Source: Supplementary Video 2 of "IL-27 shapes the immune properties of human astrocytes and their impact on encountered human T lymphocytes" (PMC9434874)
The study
The authors expose primary human fetal astrocytes to the cytokine IL-27, which is elevated in the central nervous system of multiple sclerosis (MS) patients, then co-culture them with activated human T lymphocytes and examine both cell types.

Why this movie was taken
It is the IL-27 condition of a live co-culture assay; a companion movie shows untreated astrocytes. Astrocytes (magenta, Orange CMRA dye) were treated with IL-27 for 24 h and washed. Human CD8+ T lymphocytes (green, CFSE dye), activated for 5 days with anti-CD3 and anti-CD28, were then added at about 4 per astrocyte. The assay used cells from healthy donors and MS patients; the caption does not say which donor is shown here. Single panel: three-dimensional spinning disc confocal view inside a box outline, one picture per min for about 2 h, with a printed clock in minutes (0 to 122). Gridlines: 20 µm.

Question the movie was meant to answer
How do activated CD8+ T lymphocytes move, change shape and contact astrocytes that were treated with IL-27?

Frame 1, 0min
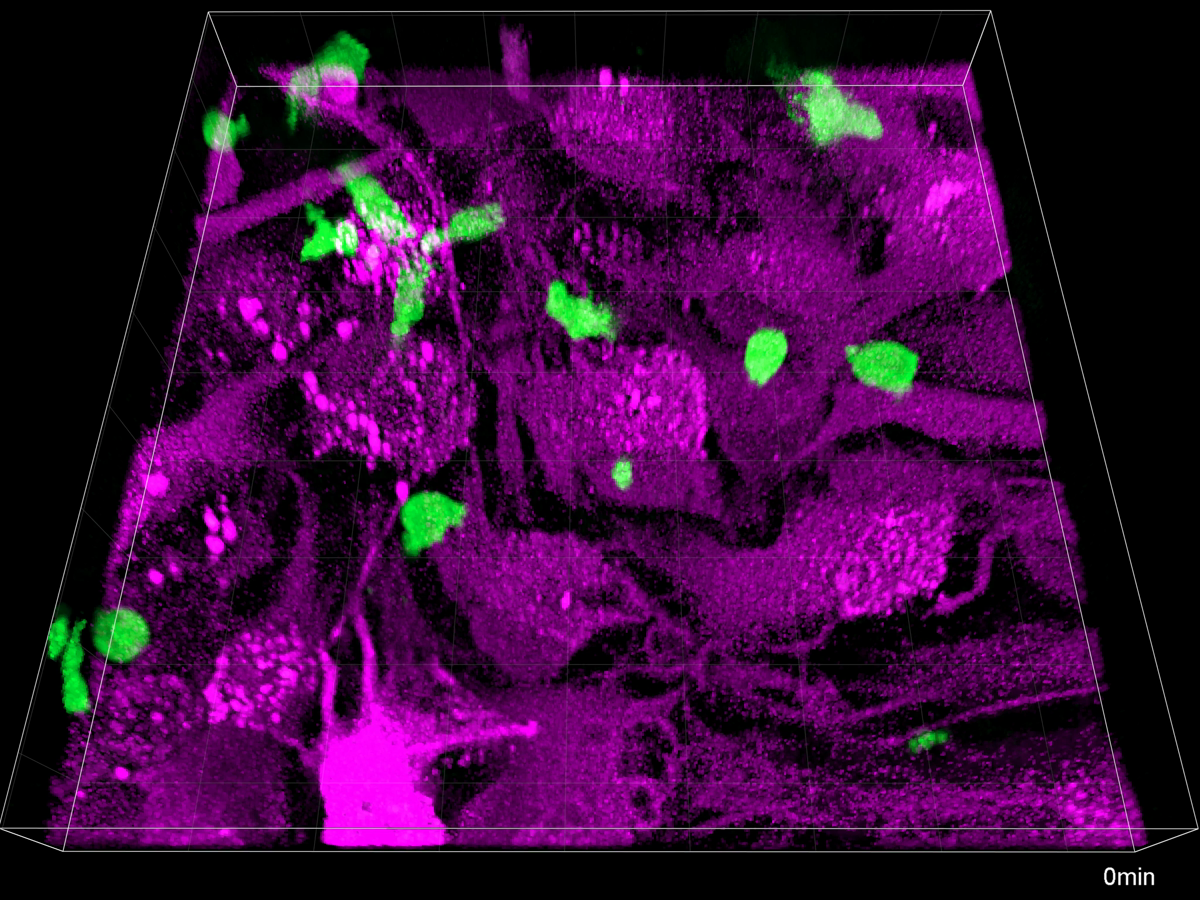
Activated CD8+ T lymphocytes are meeting a layer of human astrocytes that had a day of IL-27 before it was washed off, so any effect should come mainly through what the cytokine changed in the astrocytes. In other work, IL-27 signals through gp130 and IL-27Rα to STAT1 and STAT3 and can raise surface immune molecules. Activated T cells usually crawl by actin-driven, amoeboid movement, and integrins such as LFA-1 binding ICAM-1 can slow or anchor them. The movie tests how these lymphocytes move, deform and make contact here.

The CMRA-loaded astrocytes form a broad sheet of flattened bodies and overlapping processes with dark gaps between some of them, one lying against the flank of a compact, much brighter cell that extends thick branches. Many astrocytes hold bright granules, probably dye concentrated in vesicles.

The CFSE-labelled lymphocytes are far smaller and already differ in shape. A few are rounded, while others are elongated or irregular, which suggests polarised, motile cells. Several are grouped over one granule-rich astrocyte region, where the two labels overlap in projection; that fits close contact but does not prove it, and one frame cannot show whether they are gathering or leaving. Small CFSE-positive pieces may be fragments or partly hidden cells. One frame cannot separate crawling cells from anchored ones.

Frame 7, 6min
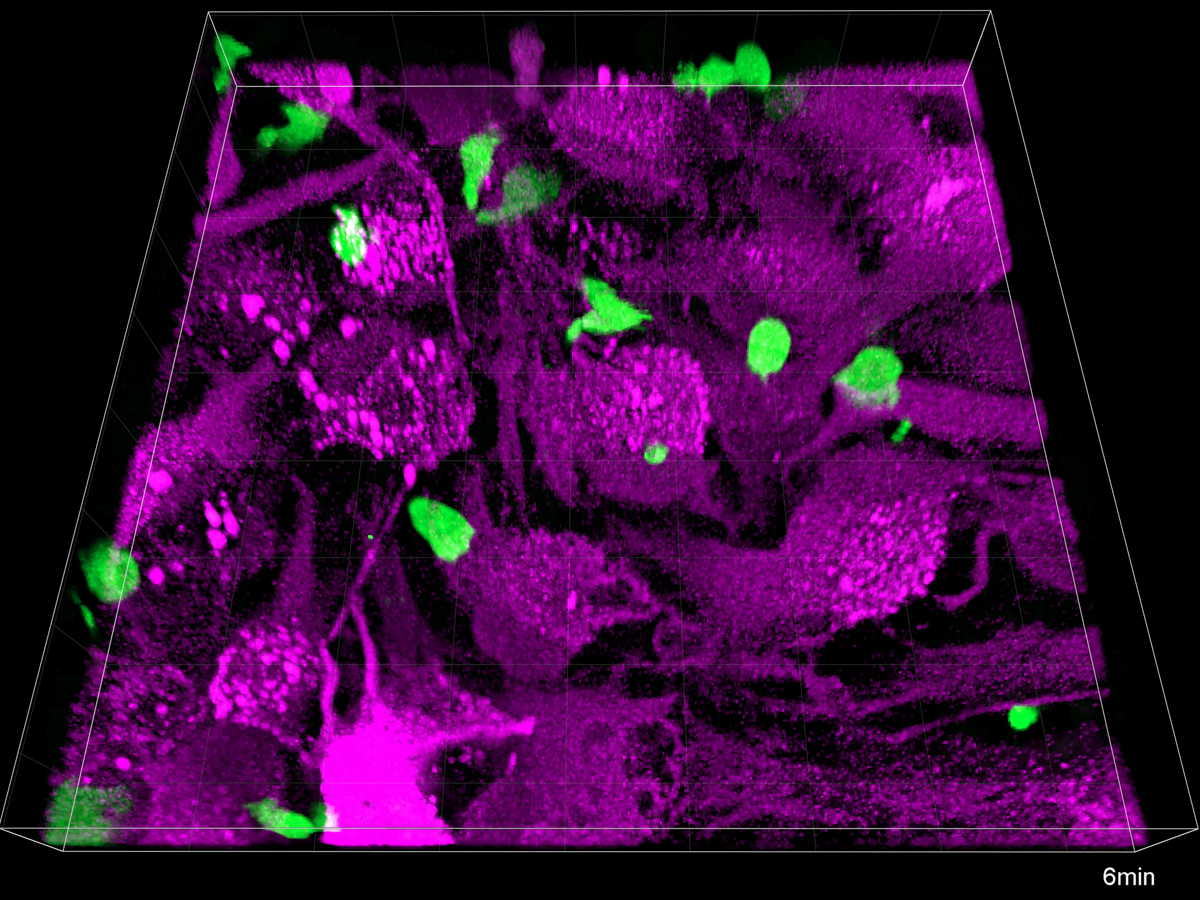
The activated CD8+ T lymphocytes now separate into fast crawlers and cells that hold their place. The group on the granule-rich astrocyte mostly disperses: one lymphocyte leaves across a neighbouring process within about a minute, and two more stretch and move off together by about 3 min. A fourth stays and rounds up over the granules, consistent with more lasting contact, although it could simply lie above or below them.

Staying put does not mean being inactive. The lymphocyte beside the central astrocyte barely advances, yet it keeps throwing out and withdrawing lobes, probably actin-driven probing around an adhesive contact. An oval cell nearby hardly moves or changes shape. Near the very bright branched astrocyte, a newly arrived lymphocyte elongates and comes to lie against its body.

Some small CFSE-positive bodies also travel, so they may be partly hidden cells rather than stuck debris. The astrocytes keep their form, so the rapid remodelling is on the T-cell side. Without the untreated movie, none of this can be attributed to IL-27.

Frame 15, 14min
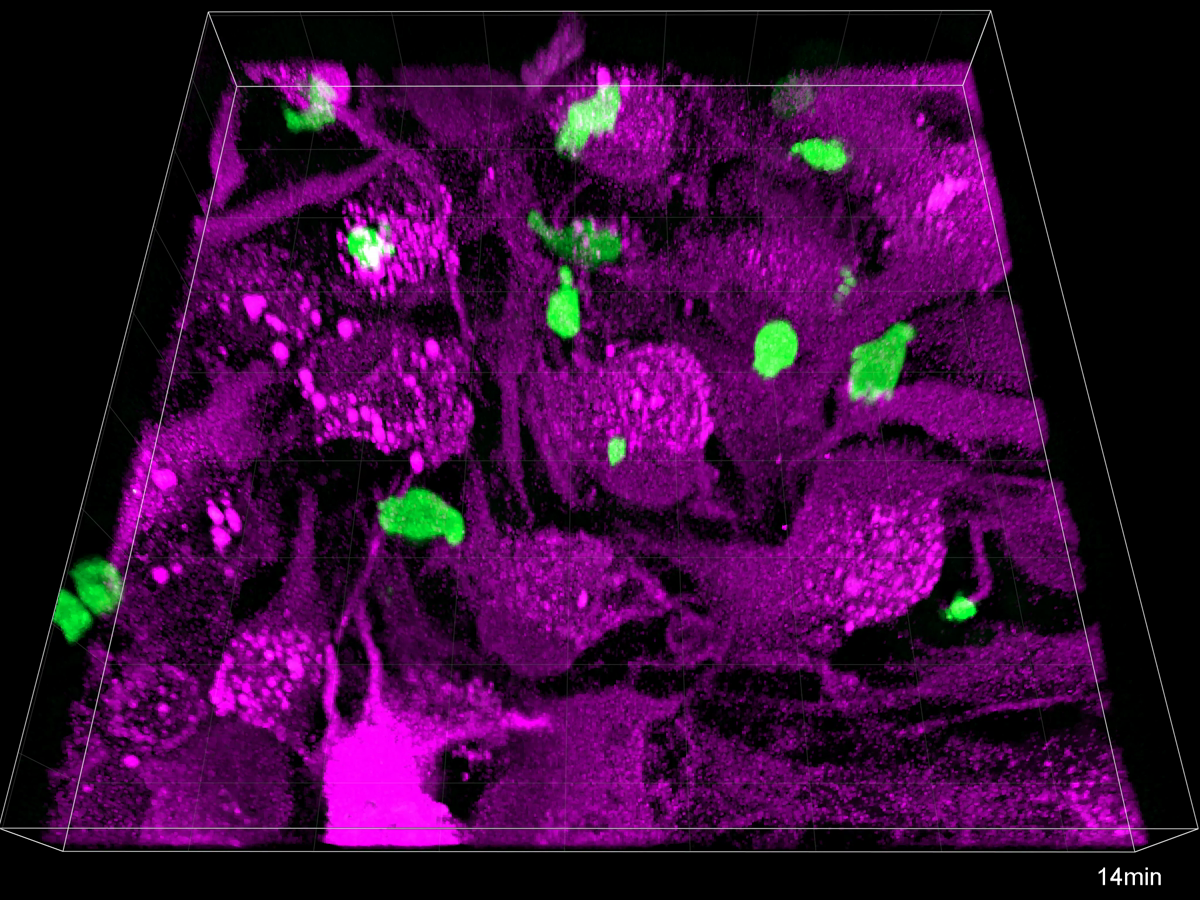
The activated CD8+ T lymphocytes keep sampling the astrocyte layer through contacts of very different duration. The cell lying against the very bright branched astrocyte flattens there at the very border of the imaged volume and is gone from view by 12 min, probably having moved out of the field, so how long that contact lasted is unknown. The lymphocyte over the granule-rich astrocyte remains, but it extends and retracts, so it is active rather than simply rounded. Another leaves the far cluster and spreads over the rear granule-rich astrocyte.

The lobed cell beside the central astrocyte withdraws its side projections, becomes a narrow rod by 10 min and briefly meets a dimmer lymphocyte at 13 min. That partner, one of the cells that had left the first granule-rich astrocyte, then stretches out with a thin tail, probably a uropod. Astrocyte granules appear across it, so it may be crawling beneath the astrocyte, though projection could mimic this. The oval cell stays put, perhaps poorly polarised or firmly anchored.

At the edge, a small CFSE-positive piece enlarges to cell size, supporting the partly hidden-cell reading. The astrocytes show no clear retraction or loss.

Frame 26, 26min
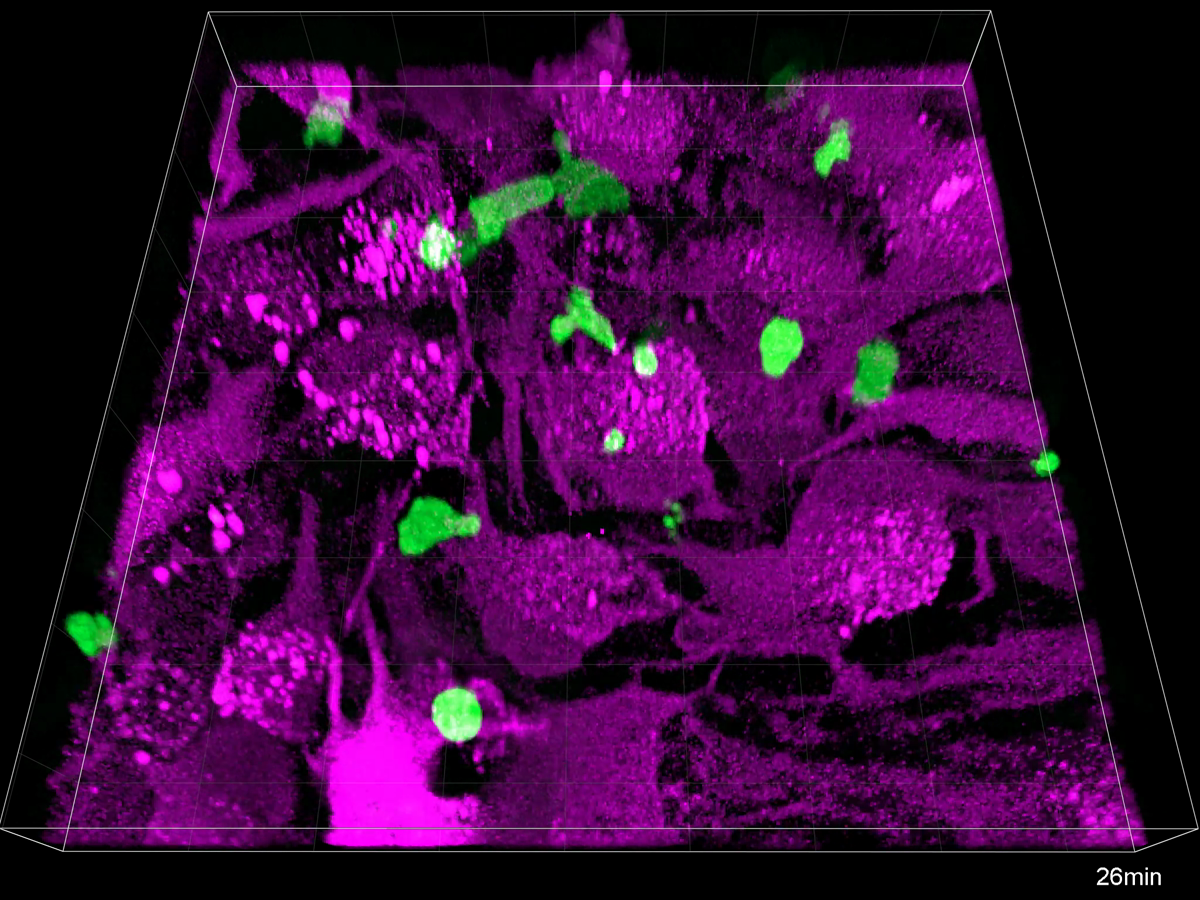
The activated CD8+ T lymphocytes now engage each other as well as the astrocytes. The cell spread over the rear granule-rich astrocyte leaves by about 16 min, another brief contact, and meets the dimmer lymphocyte; the two overlap until about 21 min. By 24 min one lymphocyte stretches into a long cylinder, and by 26 min it reaches the cell on the first granule-rich astrocyte. Activated T cells can form LFA-1–ICAM-1 contacts with each other, but overlap in projection could mimic touching.

The cell on that first astrocyte elongates, slides to the granule margin and rounds up again, so its contact is persistent but mobile. Beside the central astrocyte, the lobed lymphocyte sprouts fingers, compacts and becomes three-armed almost in place, fitting continued actin-driven probing around an anchor. The oval cell remains still.

A smooth, spherical lymphocyte about 8 µm across appears fully formed against the very bright branched astrocyte in the last minute of this interval, probably settling from the medium and not yet polarised. The dark gap beside that astrocyte was there before the lymphocyte; the astrocyte's lower margin now spreads around it, turning it into a rounded hole. The astrocytes remain broadly intact.

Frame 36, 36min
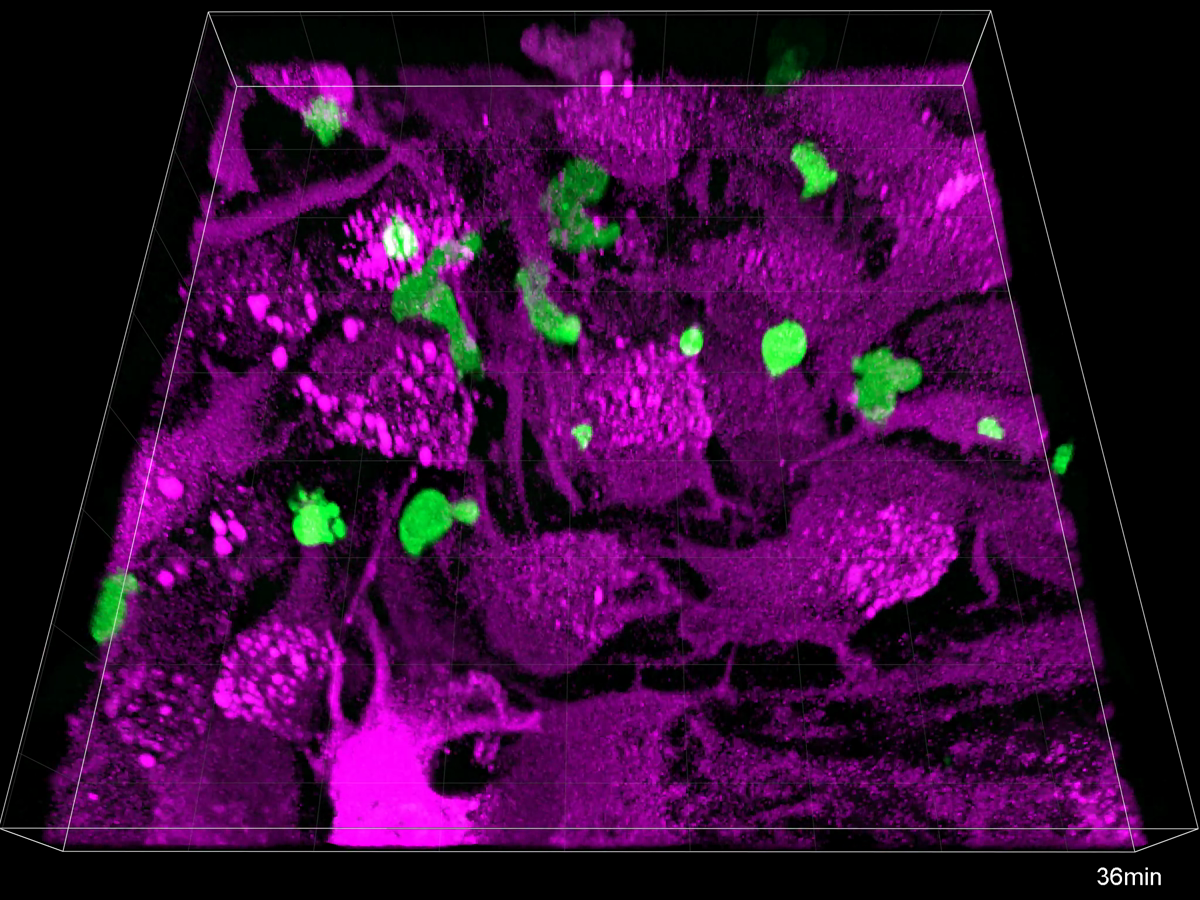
Activated CD8+ T lymphocytes can switch from rest to rapid crawling within about a minute. The spherical cell on the very bright branched astrocyte stays round until 28 min, breaks symmetry by 29 min, and by 34 min has travelled several cell lengths, brushing past a knobbed lymphocyte that holds its place. It then rounds up with surface lobes or blebs by 36 min. This supports an unpolarised cell beginning actin-driven migration; that astrocyte did not hold it.

The long lymphocyte behaves differently. Its body spreads over the first granule-rich astrocyte while a knob lags at the margin, then extends toward the next astrocyte by 36 min. The body looks dim and speckled with astrocyte granules, so it is probably squeezing beneath the astrocyte. The cell beside the central astrocyte likewise develops one dim, overlaid end.

The rounded cell remains on the first astrocyte's granules, and the oval cell barely moves. The astrocytes remain broadly intact, so these contacts cause no evident damage yet.

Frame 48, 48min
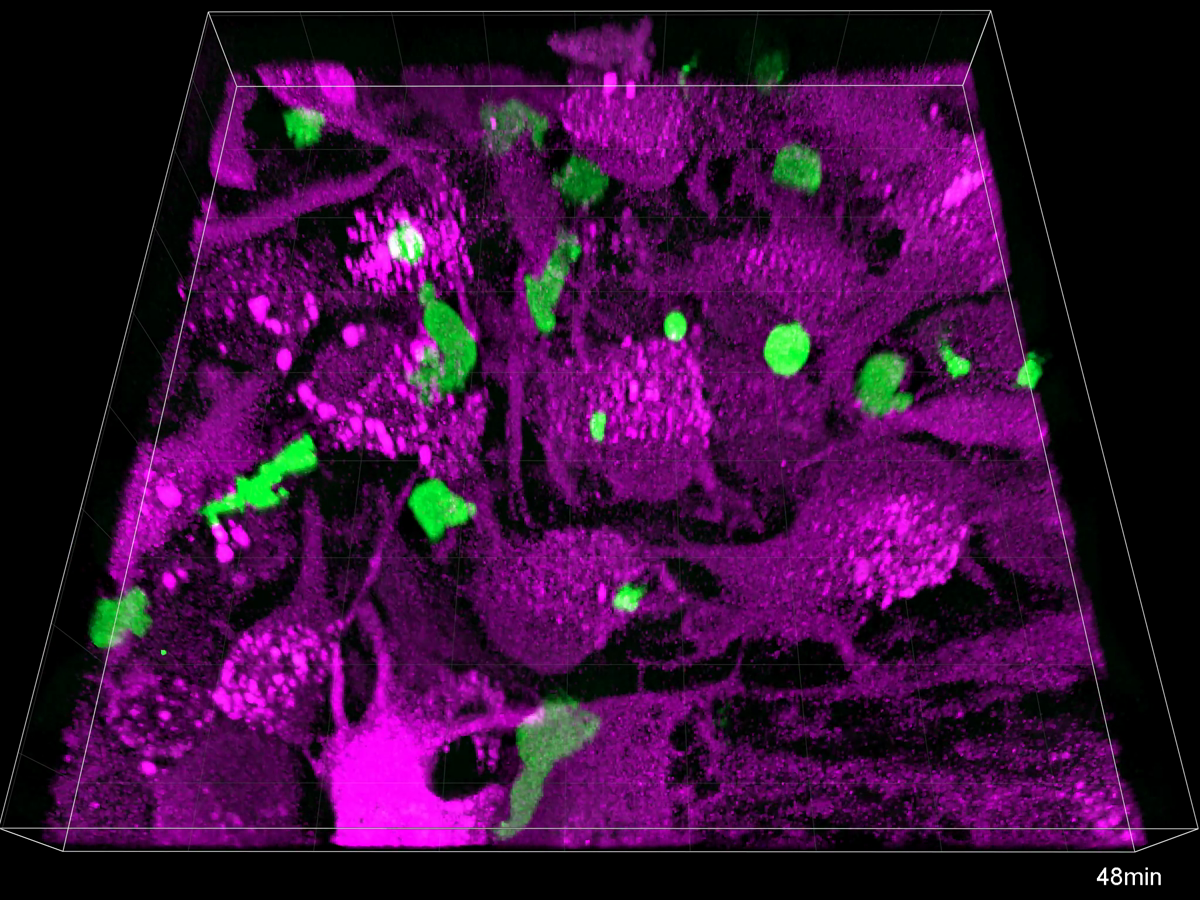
Activated CD8+ T lymphocytes now show how deformable they are as they move through the astrocyte layer. The lobed cell that had rounded up by 36 min branches by 38 min, advances, and is a long ragged rod by 46 min, so its pause was brief and its actin cortex probably reorganised into new protrusions. The knobbed neighbour stays put and gradually draws in its knob.

The long lymphocyte leaves the first granule-rich astrocyte except for a narrow tail. It pushes a dim, granule-speckled end into the second astrocyte's territory at 40 min, pulls back, and extends again by 44 min, which looks like repeated probing, probably beneath the astrocyte. A broad, pale lymphocyte emerges from the very bright astrocyte's footprint between 46 and 48 min, also consistent with crawling underneath.

Farther back, a multi-lobed outline resolves into two cells: one rounds up and the other crawls away. The rounded and oval cells remain in place, and the astrocytes stay intact.

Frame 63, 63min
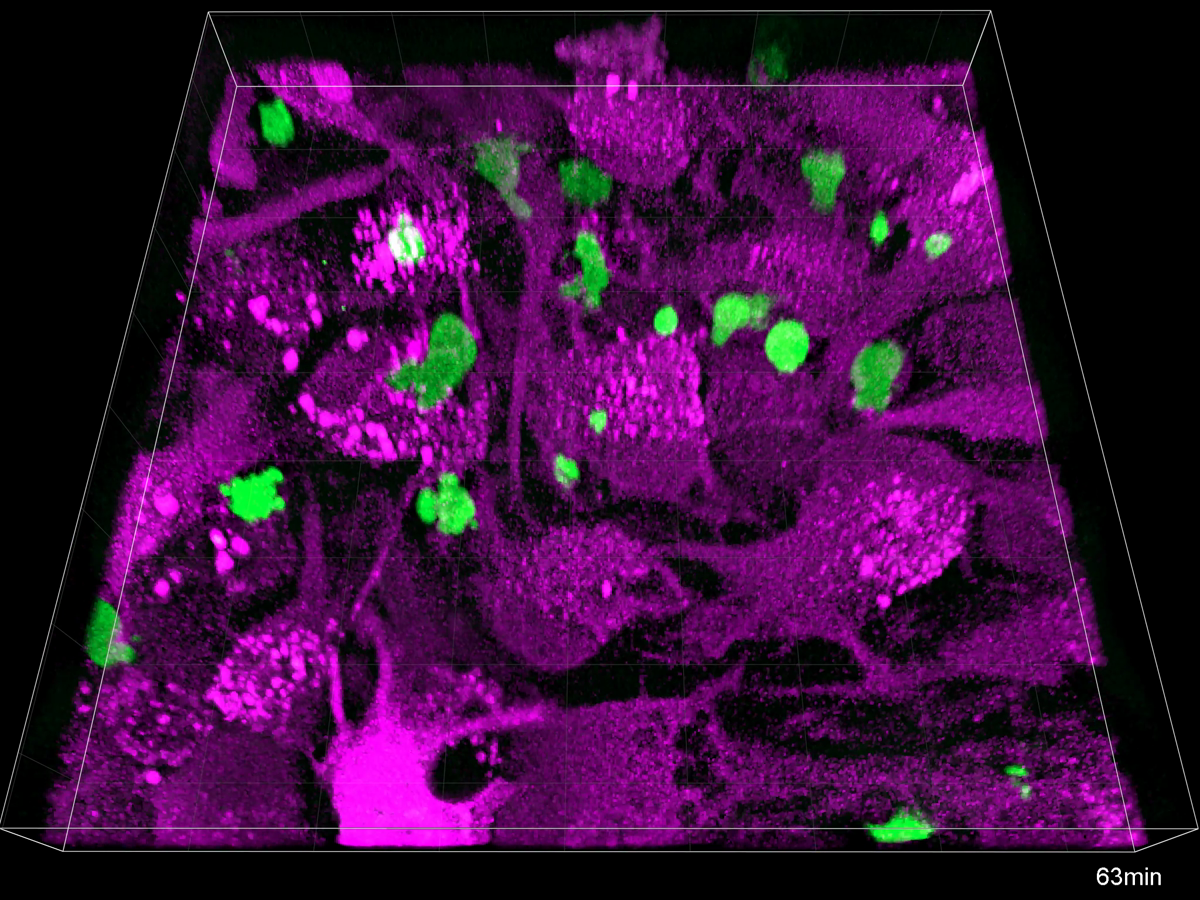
Activated CD8+ T lymphocytes can cross several astrocyte territories without being held. The broad, pale cell that emerged beside the very bright astrocyte is already over the next astrocyte by 50 min, passes through the central astrocyte's granule field with a trailing tail at 53 min, overlaps the lobed lymphocyte at 55 min and is beyond it by 57 min, about 100 µm in 9 min (roughly 11 µm/min). It then slows and bends near the far side. Its dimness and overlying granules again fit crawling underneath astrocytes, probably in confined amoeboid migration.

The lobed cell, already folded into a hook from about 51 min, stays after that encounter, straightens and sprouts an arm. The long lymphocyte also remains on the second granule-rich astrocyte; its extended end briefly meets the knobbed cell, which has stretched out, around 52–53 min before both contract. The ragged rod compacts, showing reversible polarisation.

A newcomer reaches the oval cell's side by 51 min and lingers there, while that cell stays inert. Astrocyte bodies persist despite this traffic, but the layer is not static: the gap between the near-edge astrocytes slowly widens, from about 38% to 51% of that strip since the start.

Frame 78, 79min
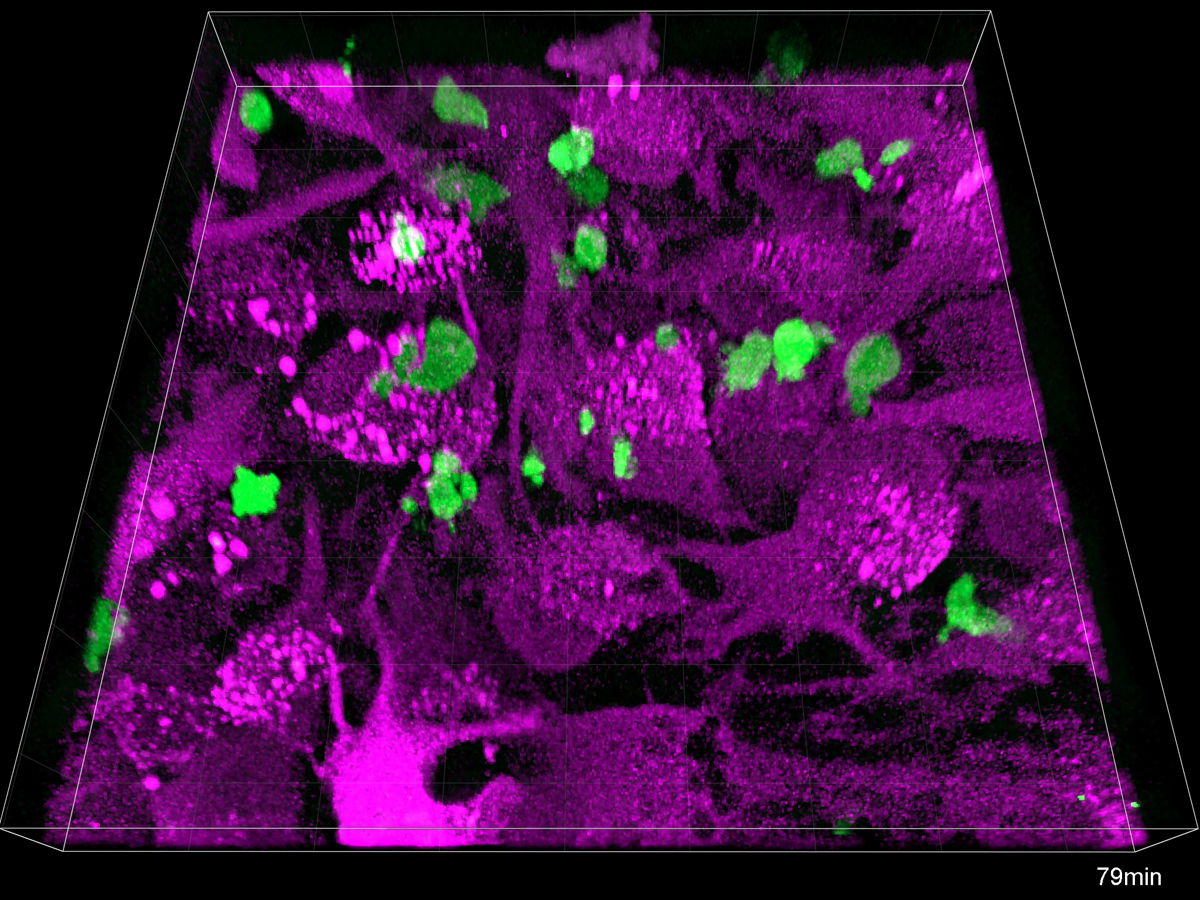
Fresh CD8+ T lymphocytes are still entering the astrocyte layer and crossing it quickly, while the resident lymphocytes hold their contacts. One crawler waits at the near edge until 65 min, stretches along the margin of the granule-rich astrocyte ahead by 72 min and is past it by 74 min, moving at a body length or more per minute, which fits amoeboid crawling. It compacts at 76 min, threads between the oval cell and its pale neighbour at 78 min, and tucks against the oval cell at 79 min. The lobes then seen on the oval cell are most likely this crawler, not its own protrusions. A second crawler follows but lingers at the same astrocyte's flank, so different cells can pass or hold onto one astrocyte.

At the rear margin of the central astrocyte, a small round body that has stayed bright abruptly loses about a third of its CFSE signal from 76 to 79 min while its CMRA-channel signal rises. The oval cell stays bright, so bleaching is unlikely. It may be a dying lymphocyte leaking dye, or one being engulfed; in an injury culture, astrocytes engulf whole dead cells (PMC3312890).

Another small body travels to the central astrocyte's granules by 79 min, which argues against passive debris. The lymphocyte on the second granule-rich astrocyte stays.

